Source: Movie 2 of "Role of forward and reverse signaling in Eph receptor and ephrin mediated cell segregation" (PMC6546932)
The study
The authors mix cultured human HEK293 cell lines that overexpress the receptor EphB2 or its ligand ephrinB1, and test what signaling into the receptor cell (forward) and into the ligand cell (reverse) does to cell behaviour and sorting.

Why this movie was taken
It shows individual cell encounters in low density culture. Green cells express EphB2; red cells express, if this is Movie 2, ephrinB1-6F, a mutant with all cytoplasmic tyrosines mutated, designed to disrupt reverse signaling. The colours label whole cells (tracker dyes CMFDA green, CMRA red; the EphB2 cells are also described as carrying GFP) and do not report signaling. Single panel, 20x objective; the methods state one image every 3 min. No clock or scale bar is visible in the two frames checked.

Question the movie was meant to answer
How does each cell, green and red, behave in shape and movement when the two types touch?

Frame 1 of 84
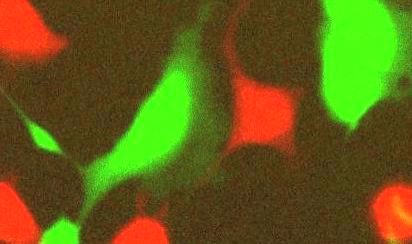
Two HEK293 populations share a sparse culture here: one overexpresses the receptor EphB2, the other its membrane-bound ligand ephrinB1 (probably the 6F mutant, whose cytoplasmic tyrosines cannot be phosphorylated). Because both proteins are anchored in membranes, they signal only where cells touch. Binding clusters EphB2 and activates its kinase, and in other work this forward signal probably acts through Rho-family GTPases to collapse processes at the contact and reverse the cell's polarity (PMC8633894). Reverse signaling through ephrinB1 could also alter the ligand cell, and the mutant is meant to weaken that arm. Single encounters should show which partner responds.

The central EphB2 cell has a thick, elongated body, tapering processes at both ends and a broad, thin lamella, seen as dim dye, extending toward the neighbouring ephrinB1 cell. That cell is angular, with concave edges drawn between points that are probably adhesions, and a long process. From its lower corner it sends a second, very thin process along the EphB2 lamella, and the two dim signals coincide there. The pair are therefore probably already in contact when the movie opens, although one sheet could lie over the other without binding; along the rest of the flank a narrow gap remains. Another EphB2 cell or cell fragment, to the left, is strung along a fine thread. One ephrinB1 cell contains mixed signal, perhaps internalised EphB2-cell material or simply overlap. A single frame cannot show whether any cell is advancing or retracting.

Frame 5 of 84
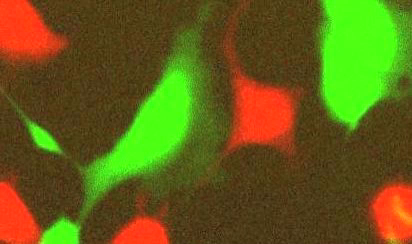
Neither the EphB2 cells nor the ephrinB1 cells visibly change over this interval. The central EphB2 cell keeps its lamella beside the lower corner of the angular ephrinB1 cell, with no sign of collapse or advance, and the ephrinB1 cell holds its concave edges and long process. Even the fine thread carrying the small EphB2 cell or fragment stays the same.

This should not be read as about 12 minutes of stable contact, because the background grain also looks the same and the movie is probably repeating one exposure. Live HEK293 lamellae would usually ruffle at least slightly over several 3-minute intervals. The stillness therefore says nothing about whether EphB2 has been activated or whether the two cells are touching, and the starting arrangement remains the baseline for judging which partner responds.

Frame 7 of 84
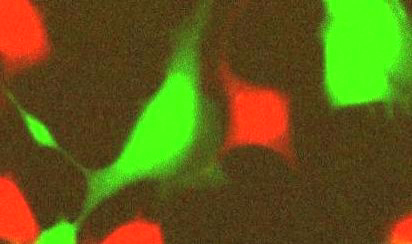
The cells are now visibly moving, which supports the earlier view that the first stillness was a repeated exposure. The central EphB2 cell is already losing part of the lamella that faces its ephrinB1 neighbour. The sheet's visible area falls by about a quarter: its outer margin draws back along the upper flank, while the thick body swells toward the neighbour and fills some of the ground behind it. Below the neighbour's lower corner the sheet holds its reach and condenses into a brighter lobe, where the ephrinB1 cell's thin process overlaps it. Contact is likeliest at that lobe, yet it has not been pulled in, so any forward signal has so far produced thinning of the sheet rather than local collapse. Ordinary ruffling could do the same.

The angular ephrinB1 cell stays spread but shifts its anchor points: its long process fades, its far lower corner draws out into a spike, and its body moves slightly toward the EphB2 cell. This could be ordinary adhesion turnover.

The other large EphB2 cell pulls in its pointed tip, leaving a blunt edge and faint fibre-like extensions. No labelled ephrinB1 cell visibly touches that tip, so retraction alone cannot be taken as evidence of Eph signaling.

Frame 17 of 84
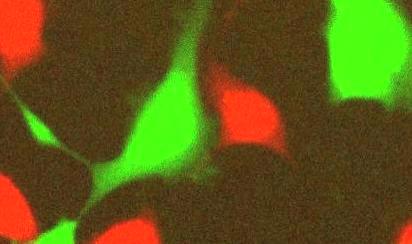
The central EphB2 cell continues to withdraw the lamella facing its ephrinB1 neighbour, leaving less than half of its starting area. The lobe beneath the neighbour's lower corner shrinks to a ragged remnant, and the thin sheet along that flank narrows to small patches, while a faint new protrusion appears on the cell's opposite side. This is what forward signaling would be expected to do: in other work, activated EphB2 collapses lamellae by changing Rho-family activity and actomyosin tension. Ordinary ruffling could also explain it.

The ephrinB1 cell does not retreat. It rounds off its far corner, broadens its upper process and moves toward the EphB2 cell, so the two margins now meet along part of the flank with no resolvable gap, and its thin corner process still overlaps the remnant lobe. Contact is therefore likely, though binding is not reported. The response is asymmetric so far: the receptor cell loses its sheet and the ligand cell comes on.

The distant EphB2 cell's edge also becomes concave without a visible ephrinB1 partner, so remodelling also occurs without contact.

All this happens in one abrupt step, so exposures are repeated throughout; frame counts overstate elapsed time, and the real step may be only about 3 minutes.

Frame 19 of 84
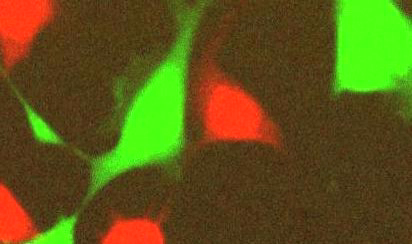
The central EphB2 cell appears to be repolarising away from its ephrinB1 neighbour. It has lost almost all the lamella on the facing flank, leaving a straight, sharp edge and a short tail at the lower corner, while the faint protrusion on its far side has grown into a broad, ruffled sheet. The body shifts the same way. Loss of protrusion on one side with gain on the other resembles contact repulsion better than random ruffling, although spontaneous repolarisation remains possible. Probably forward signaling raises contractility at the facing edge while Rac-driven actin assembly moves to the free edge.

The ephrinB1 cell again advances rather than retreats: its body moves toward the EphB2 cell, and dim, thin extensions spread into the vacated space, one reaching toward the withdrawn corner. The asymmetry noted earlier therefore strengthens, with the receptor cell yielding and the ligand cell following. Without a control ligand cell, this cannot be credited to the 6F mutation.

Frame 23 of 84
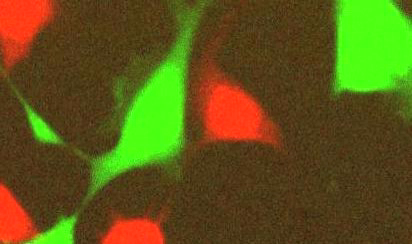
Neither the EphB2 cells nor the ephrinB1 cells visibly change over this interval. The central EphB2 cell keeps its straight facing edge, the short tail at its lower corner and the faint ruffled sheet on its far side, while the ephrinB1 neighbour holds the same position and thin extensions. The background grain also matches, so this is almost certainly the same exposure repeated, not a pause in movement.

The stillness therefore does not show that the repulsion-like response has finished, or that the narrow gap between the two cells is stable. Whether the EphB2 cell goes on to migrate away behind its new sheet, as a lasting repolarisation would predict, or re-extends toward its neighbour, as random ruffling would allow, remains open. So does whether the ephrinB1 cell's extension makes new contact with the withdrawn corner.

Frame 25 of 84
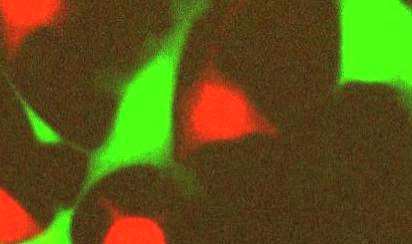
The central EphB2 cell keeps yielding, and its ephrinB1 neighbour keeps following. The EphB2 cell's body shifts farther toward its free side, behind a facing edge that stays straight and free of lamella. The far sheet becomes patchier, surviving mainly as a faint upper flap, so the body probably moves partly into ground the sheet had explored. This favours lasting repolarisation over brief ruffling, with actomyosin tension probably holding the facing edge smooth.

The withdrawal is not uniform: the short tail at the EphB2 cell's lower corner re-extends as a thin protrusion passing below the neighbour. Any repulsive signal is therefore probably local, or that corner is escaping it.

The ephrinB1 cell moves its body forward by a similar amount, broadens its dim leading margin and points a spike at that corner, while its rear tip lags. It shows no collapse, but contact remains unresolved, so simple chasing into free space is still possible.

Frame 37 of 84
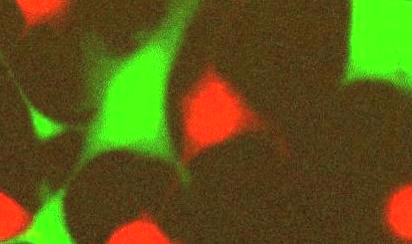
The central EphB2 cell consolidates its repolarisation: its body shortens, broadens and shifts a little farther from the ephrinB1 neighbour, and the patchy far sheet regrows into a wide lamella on the free side. Actin assembly is probably now concentrated there, while tension draws the facing edge into a smooth concave curve between its upper process and lower corner. Sustained polarity over successive steps fits repulsion better than random ruffling.

The escaping lower corner also yields. Its flap first concentrates into a small terminal lobe, then shrinks to a thin spike. Meanwhile the ephrinB1 cell's pointed corner grows a long, dim process that crosses the base of this spike, and the two signals coincide where they cross. This is the likeliest contact at this stage, so a local forward signal could explain the spike's collapse, although crossing without binding looks the same.

The ephrinB1 cell creeps forward in the first of these two steps and then stops. Its dim leading margin narrows, its upper spike shortens, and a thin process trails from its rear. It still extends toward its partner at the corner rather than collapsing, so the asymmetry persists, and a narrow gap remains along most of the flank.

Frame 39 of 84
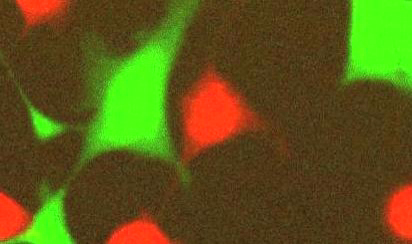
Neither the EphB2 cells nor the ephrinB1 cells visibly change over this interval. The background grain also matches, so this is almost certainly the same exposure repeated, and it does not show that the encounter has stabilised.

The held view shows how small the remaining contact is. The ephrinB1 cell's pointed corner, and the dim process that leaves it, lie across the narrow neck of the EphB2 cell's thin process, whose slightly widened end extends past them. If the membranes touch there, EphB2 signaling would be confined to a very small patch, but overlap without binding cannot be excluded.

The smooth concave facing edge is only weak evidence for repulsion. The same cell has a similar arc along its lower side, with no ephrinB1 cell close against it. Such arcs probably reflect general actomyosin tension between adhesions, so the stronger evidence remains the earlier loss of facing lamella and sustained movement away.

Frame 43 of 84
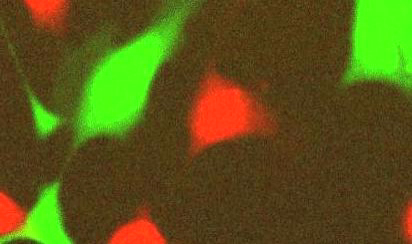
The central EphB2 cell lets go of its last foothold beside the ephrinB1 neighbour. In one step its lower corner and thin process disappear, and the body slims into a slanted spindle and shifts toward its free side, so the gap between the cells widens about fourfold. The adhesions holding that corner have probably released, letting actomyosin tension pull it in. On the free side, the lamella reaches farther but is fainter, consistent with continued forward polarity. Because the loss occurs at the likeliest contact site, it fits repulsion by local forward signaling, though ordinary rear detachment would look similar. At 3 min per exposure the pair stayed close or overlapping for about 20 minutes, near the 25 min mean measured for EphB2 cells meeting normal ephrinB1 cells (PMC5550979).

The ephrinB1 cell, which had already stopped advancing, now shifts the other way, by much less than the EphB2 cell. Its pointed corner draws back, the dim process that crossed the EphB2 spike fades almost to background, and its trailing process shortens into a broad, dim flap. This may be recoil after a shared attachment broke, or spontaneous repolarisation. Its response remains much milder, without collapse.

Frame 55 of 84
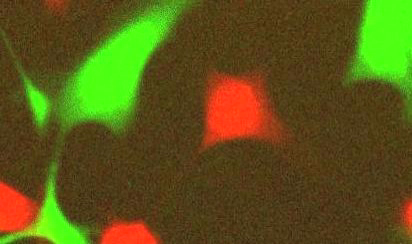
The central EphB2 cell and its ephrinB1 neighbour are now moving apart, in two steps. The EphB2 body advances into ground its faint free-side sheet had covered, the facing edge stays clear of lamella, and a blunt lower corner re-forms on the near side without reaching the neighbour. The ephrinB1 cell squares off, spreads a flap on its far side and moves away too, leaving a barely visible strand that points back from its lower corner and is probably a retraction fibre. With no visible contact, this is probably persistence of the polarity each cell had already set, not fresh signaling. Mutual separation also limits the asymmetry: the ligand cell can retreat, but it does so without collapsing.

A second encounter is now more informative. Near the lower left, an ephrinB1 cell advances against an EphB2 cell it has bordered since the start, and the zone of mixed signal between them grows, so their overlap is deepening rather than being resolved. The EphB2 cell shifts away and narrows, while the thread joining it to the central EphB2 cell thickens into a process. Narrowing beside the ligand cell could be partial yielding to forward signaling, but tension along that process, or pushing by the advancing cell, could also cause it.

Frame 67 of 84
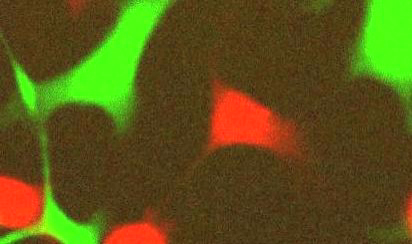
The central EphB2 cell stretches toward other EphB2 cells. Over two steps, its far-side sheet consolidates into a broad bridge reaching and passing the small EphB2 cell or fragment, while its near flank creeps only slightly farther away and its blunt lower corner stays in place, probably held by adhesions. Its margins bow inward, as expected when actomyosin tension pulls between adhesions. Contacts between EphB2 cells are repelled less than contacts with ephrinB1 cells, but not exempt: with low endogenous ephrinB ligands, 47-67% of such collisions ended in collapse in the related assay, against 84% with ephrinB1 cells (PMC5550979). Fusion or firm adhesion cannot be judged here.

The separated ephrinB1 cell draws in one upper corner and extends its far-side flap, becoming triangular; without visible contact, this is probably continuing polarity.

At the lower-left encounter, the ephrinB1 cell's front becomes rounded and presses against the base of the EphB2 cell's process, with the mixed signal still extensive. The EphB2 cell narrows there but does not collapse. It also pushes a thin lobe up to a second ephrinB1 cell; the lobe reaches that cell's edge, then draws back and curls upward in the next step. That brief touch and withdrawal resembles local repulsion, while the older contact beside it persists, so apparent contact need not trigger prompt withdrawal.

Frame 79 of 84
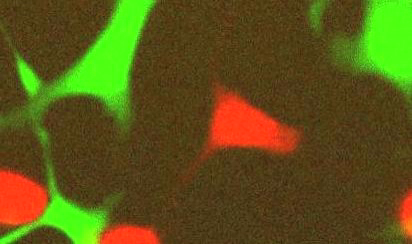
The lower-left EphB2 cell now lies between two ephrinB1 cells without collapsing, but its long overlap with the first one has resolved. In the first of two steps, the mixed signal they shared falls by about 70%, leaving the cells edge to edge. Local withdrawal of a thin ephrinB1 sheet, of the EphB2 cell, or of both would do this; the ephrinB1 cell body itself does not retreat but advances slightly, and the base of the EphB2 cell's process shifts away, bending the process. In the second step the EphB2 body broadens and meets the second ephrinB1 cell, with new mixed signal at their border, while its nearby lobe thins to a spike. This may be local yielding to forward signaling, but pushing by the advancing cell would look similar. Either way, apparent contact does not abolish spreading.

The central EphB2 cell's near flank goes on creeping away slowly while its lower corner stays anchored and tapers. Its bridge narrows into a band extending past the small EphB2 cell or fragment, probably under actomyosin tension between distant adhesions.

The separated ephrinB1 cell gathers its far flap into a blunt lobe, and on the opposite side a thin process becomes distinct along the line of the faint strand it left as it moved off. Its body barely moves, so the cell is probably refilling or extending along that old fibre, which needs no fresh ephrin signal to explain it.

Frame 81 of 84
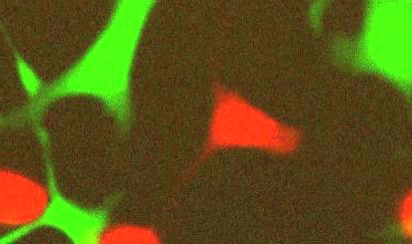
Neither the EphB2 cells nor the ephrinB1 cells visibly change over this interval. The background grain also matches, so this is almost certainly the same exposure held again. It does not show that the lower-left EphB2 cell has settled into stable contact with its two ephrinB1 neighbours, or that the central EphB2 cell has stopped withdrawing.

The held view does show how the first encounter stands. A wide gap separates the central EphB2 cell from its former ephrinB1 partner, and the EphB2 cell's near corner tapers into a faint, thin fringe that ends well short of it. Some protrusion therefore persists on the side that once lost its lamella, so any earlier repulsive signal has probably not suppressed that side permanently. The ephrinB1 cell's thin process also ends in open space, so its current shape cannot be attributed to visible contact with an EphB2 cell.

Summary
EphB2 and membrane-bound ephrinB1 can signal only where cells touch. In other work, forward signaling through EphB2 collapses processes at the contact and reverses polarity (PMC8633894), while reverse signaling can affect the ephrinB1 cell. The movie holds each exposure for six frames, giving 14 exposures; at 3 min each, it probably covers 39 min.

The central EphB2 cell opens with a lamella toward its ephrinB1 neighbour, overlapped by a thin process from that cell (frame 1, 0 min). The lamella's area falls at every step, by about a quarter at 3 min (frame 7) and by nearly four fifths at 9 min (frame 19). The cell then moves away behind a new sheet on its free side. Its last process shrinks where the ephrinB1 cell's corner crosses it (frame 37, about 18 min) and disappears by frame 43 (about 21 min). The ephrinB1 cell advances without collapsing until about 15 min, stops, then moves back from about 21 min. The EphB2 cell later stretches past a small EphB2 cell or fragment.

At the lower left, another EphB2 cell overlaps an ephrinB1 cell from the start. The overlap grows until about 27-33 min and mostly resolves by 36 min (frame 73), while the EphB2 cell stays spread and meets a second ephrinB1 cell (frames 79-81, 39 min). Apparent contact therefore does not always cause prompt withdrawal.

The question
The movie answers this partly. In the central encounter, the EphB2 cell loses its facing lamella, repolarises and leaves (frames 1-43). The ephrinB1 cell stays spread and moves into the vacated space, drawing back only mildly from frame 43. This asymmetry fits repulsion through forward signaling with a weak ligand-cell response. The roughly 20 min of closeness is near the 25 min mean contact reported for EphB2 cells with normal ephrinB1 cells, where 84% of collisions ended in EphB2-cell collapse (PMC5550979).

The companion low-density movie, probably normal ephrinB1, looks different: the ephrinB1 cell approaches, rounds up almost completely against the EphB2 cell and backs off, while the EphB2 cell loses its facing sheet. Here the ephrinB1 cell never rounds up. That is what loss of reverse signaling would predict, but it is one encounter in each movie, their identities are inferred, and related work reports collapse in one or both partners with normal ephrinB1 (PMC5550979). It cannot be assigned to the 6F mutation.

The lower-left encounter weakens any simple rule, because that EphB2 cell narrows and its process bends but its body broadens. Membrane binding is never shown, and distant EphB2 edges also retract.

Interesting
1. One ephrinB1 cell at the lower right contains mixed signal (frame 1). It could have internalised EphB2-cell membrane: in other EphB2 and ephrinB1 cells, trans-endocytosis accompanies and is needed for repulsion (PMC5836524). Confidence is low, because overlap or debris would look alike. Mixed signal near the same place late on (frame 81) is better explained by a faint EphB2 sheet that has spread up to an ephrinB1 cell there, which may not be the same cell. Confocal stacks with tagged EphB2, with and without an endocytosis inhibitor, would test it.

2. EphB2 cells stay linked by thin processes, and the central cell builds a bridge past the small EphB2 cell or fragment (frames 55-81). Such links could carry tension that pulls cells away from ephrinB1 partners without any Eph signal. I am confident of the links, not of their mechanical role. Laser cutting and watching for recoil would test it.

3. EphB2 cells resolve contact at different speeds: about 20 min in the central pair, about 36 min at the lower left. Receptor level, contact area or desensitisation could explain this; contact with ephrinB1 cells is reported to lower EphB2 levels through endocytosis (PMC8633894). Confidence is moderate for the difference and low for its cause. Imaging an EphB2 activity reporter alongside a membrane marker would separate these.

